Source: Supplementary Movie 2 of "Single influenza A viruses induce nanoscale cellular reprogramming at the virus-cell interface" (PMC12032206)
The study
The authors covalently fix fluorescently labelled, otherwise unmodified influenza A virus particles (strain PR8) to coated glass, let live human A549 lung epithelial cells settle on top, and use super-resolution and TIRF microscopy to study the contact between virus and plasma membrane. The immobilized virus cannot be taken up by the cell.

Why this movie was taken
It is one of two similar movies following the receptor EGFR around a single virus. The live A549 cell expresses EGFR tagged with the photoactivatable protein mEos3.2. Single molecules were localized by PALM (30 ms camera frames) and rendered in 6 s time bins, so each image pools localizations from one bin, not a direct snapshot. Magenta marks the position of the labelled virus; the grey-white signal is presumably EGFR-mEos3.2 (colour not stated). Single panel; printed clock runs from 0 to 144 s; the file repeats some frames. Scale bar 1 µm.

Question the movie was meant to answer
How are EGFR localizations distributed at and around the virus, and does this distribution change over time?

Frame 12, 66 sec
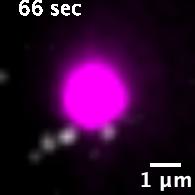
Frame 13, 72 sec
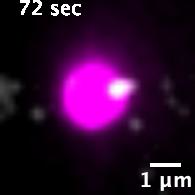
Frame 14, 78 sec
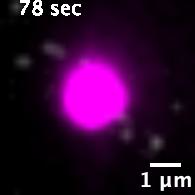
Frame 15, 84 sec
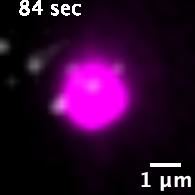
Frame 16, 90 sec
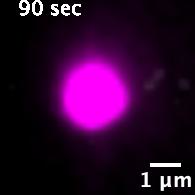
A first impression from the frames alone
A weak EGFR place outside the virus label is reused five times in 78 s. Frames: the innermost focus of the 66 s chain, the lone weak foci at 96 and 102 s, the curved patch at 120 s and the long patch at 144 s all overlie one place to within roughly 0.25 µm, most within about 0.15 µm. The notes treated them as separate passing receptors. Some other detections lie 0.3-0.5 µm away, for example at 30 and 42 s. Several of these bins contain almost nothing else, so a general rise in activation does not explain the recurrence. Inference: a lasting but shallow trap (corral, clathrin zone, adhesion edge or cholesterol-rich domain) may repeatedly slow passing receptors. Such a place well beyond the reach of a 100 nm virion would mean that reuse alone is not evidence of a virus effect. The 96 and 102 s detections may come from one molecule, and the place was picked after the fact.

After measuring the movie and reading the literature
EGFR keeps returning to one label-free membrane patch
In one recording of one cell, receptor signal appeared in 9 of 48 six-second bins at a single patch about 1.7 µm from the virus label, 4 of them in later frames the first reader had not seen; what makes the patch is untested, and only 1 of 10 such sites in two movies behaved this way.

What could not be tested comes first. There are no raw tracks, no virus-free movie and no clathrin, actin or adhesion marker, so neither trapping nor its cause can be checked. What can be checked is whether EGFR signal returns to one place more than chance allows.

The authors read recurring EGFR clusters at an immobilized influenza particle as exchange between the contact and surrounding membrane. The first reader noticed five visits to a place outside the label. They are there: foci at 66, 96, 102, 120 and 144 s lie 0.07-0.26 µm from a centre 1.75 µm from the label centre. Three are faint, one of them doubtful; two are strong and elongated, so 'weak' is only partly right. The rendering grid is about 0.16 µm, so this is a zone, not a point.

Those five visits alone are borderline. The file runs on to 282 s with 23 bins the first reader was not given. The place was hit in four, against 0.7-0.8 expected after local shuffling in single bins or blocks (p 0.001-0.005). Corrected for all 13 sites chosen from the first halves of two movies, p is 0.003-0.034 at two thresholds, but 0.046-0.091 at the strictest. Foci were about five-fold denser inside 0.25 µm than around it in both halves.

Several results weigh against it. Moving the centre by one rendered pixel gives p from 0.01 to 0.48. A wider radius weakens it, 2 of 72 ring positions match it, and the whole-movie test is inconclusive. Only 1 of 10 off-label sites recurs, and none of 6 in Movie 1.

A single immobile blinking molecule does not fit dots 0.32 µm apart. There is no excess virus label there. Closer membrane-glass contact remains open. I favour a lasting EGFR-rich zone at about 55%, with chance at about 27%.

This would be ordinary. The same group reported EGFR clusters in unstimulated A549 cells lasting 140 s on average, as a lower limit, and Supplementary Fig. 5 shows about 0.45 clusters per µm². The paper displays these off-label spots in Supplementary Fig. 6B without marking them. What remains is one example suggesting that recurrence needs an off-virus control. It does not contradict the separate evidence of slower, sialic-acid-dependent EGFR mobility at viruses.

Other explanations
(1) Chance among many places: about 27%. For: family-wise p 0.046-0.091 at the strict threshold, centre and radius sensitivity, 1 of 10 sites. Against: family-wise p 0.003-0.034 at thresholds 8-15 on unseen frames. (2) A small patch of closer membrane-glass contact or brighter TIRF field, giving more detections without retention: about 13%. For: the field is unevenly sampled. Against: only that density falls about five-fold beyond 0.25 µm; not testable without a membrane marker. (3) One mEos3.2 molecule blinking or staying: about 3% for the whole series, plausible for pairs. Against: gaps up to 48 s, foci 0.32 µm apart at about 20 nm precision, so an immobile molecule is excluded and a moving one is not; published mEos3.2 median off-time is 3 frames, under other conditions (PMC7536177). (4) A second dim virus: about 1%; no red excess, unlabelled particles not excluded. (5) Drift, compression or display: about 1%; the authors state drift correction. The 120 s patch alone is doubtful.

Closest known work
Nearest: PMC7371231 (opened), same lab: EGFR-mEos3.2 in live A549 cells forms nanodomains without stimulation, also ventrally, mean lifetime 140 s (dorsal), a lower limit. Same: lasting EGFR places not made by a virus and refilled by new activations. Left as new: one such place seen beside an immobilized virus, in a recording used to argue recurrence at the virus. PMC10250379 (opened): hotspots of recurrent clustering, with a Monte Carlo chance test, for syntaxin1a. PMC4648588 (opened): EGFR alternates between free, confined and immobile states and gathers in clathrin-coated pits. PMC10170156 (opened): EGFR confinement in tetraspanin (200-400 nm) and clathrin nanodomains. PMC7536177 (opened): mEos3.2 blinking. PMC11548882 (abstract only): transient EGFR visits to PI(4,5)P2 nanodomains.

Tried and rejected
Repeated frames: only the empty first three bins are identical. Whole-movie maximum: inconclusive (p 0.03-0.6), and it also fails to flag the obvious label-edge focus, so low power. Split-half map correlation: weak in both movies (0.27-0.32 raw, 0.11-0.16 local), so stable places are not general. One nanocluster: rejected, foci differ by up to two rendered pixels. Hidden labelled virus: no red excess. Label-edge focus at 36-66 s: 0 hold-out visits. My earlier statement that the place is 'at least as reproducible' as the label site is withdrawn: 4 against 3 visits does not rank them.

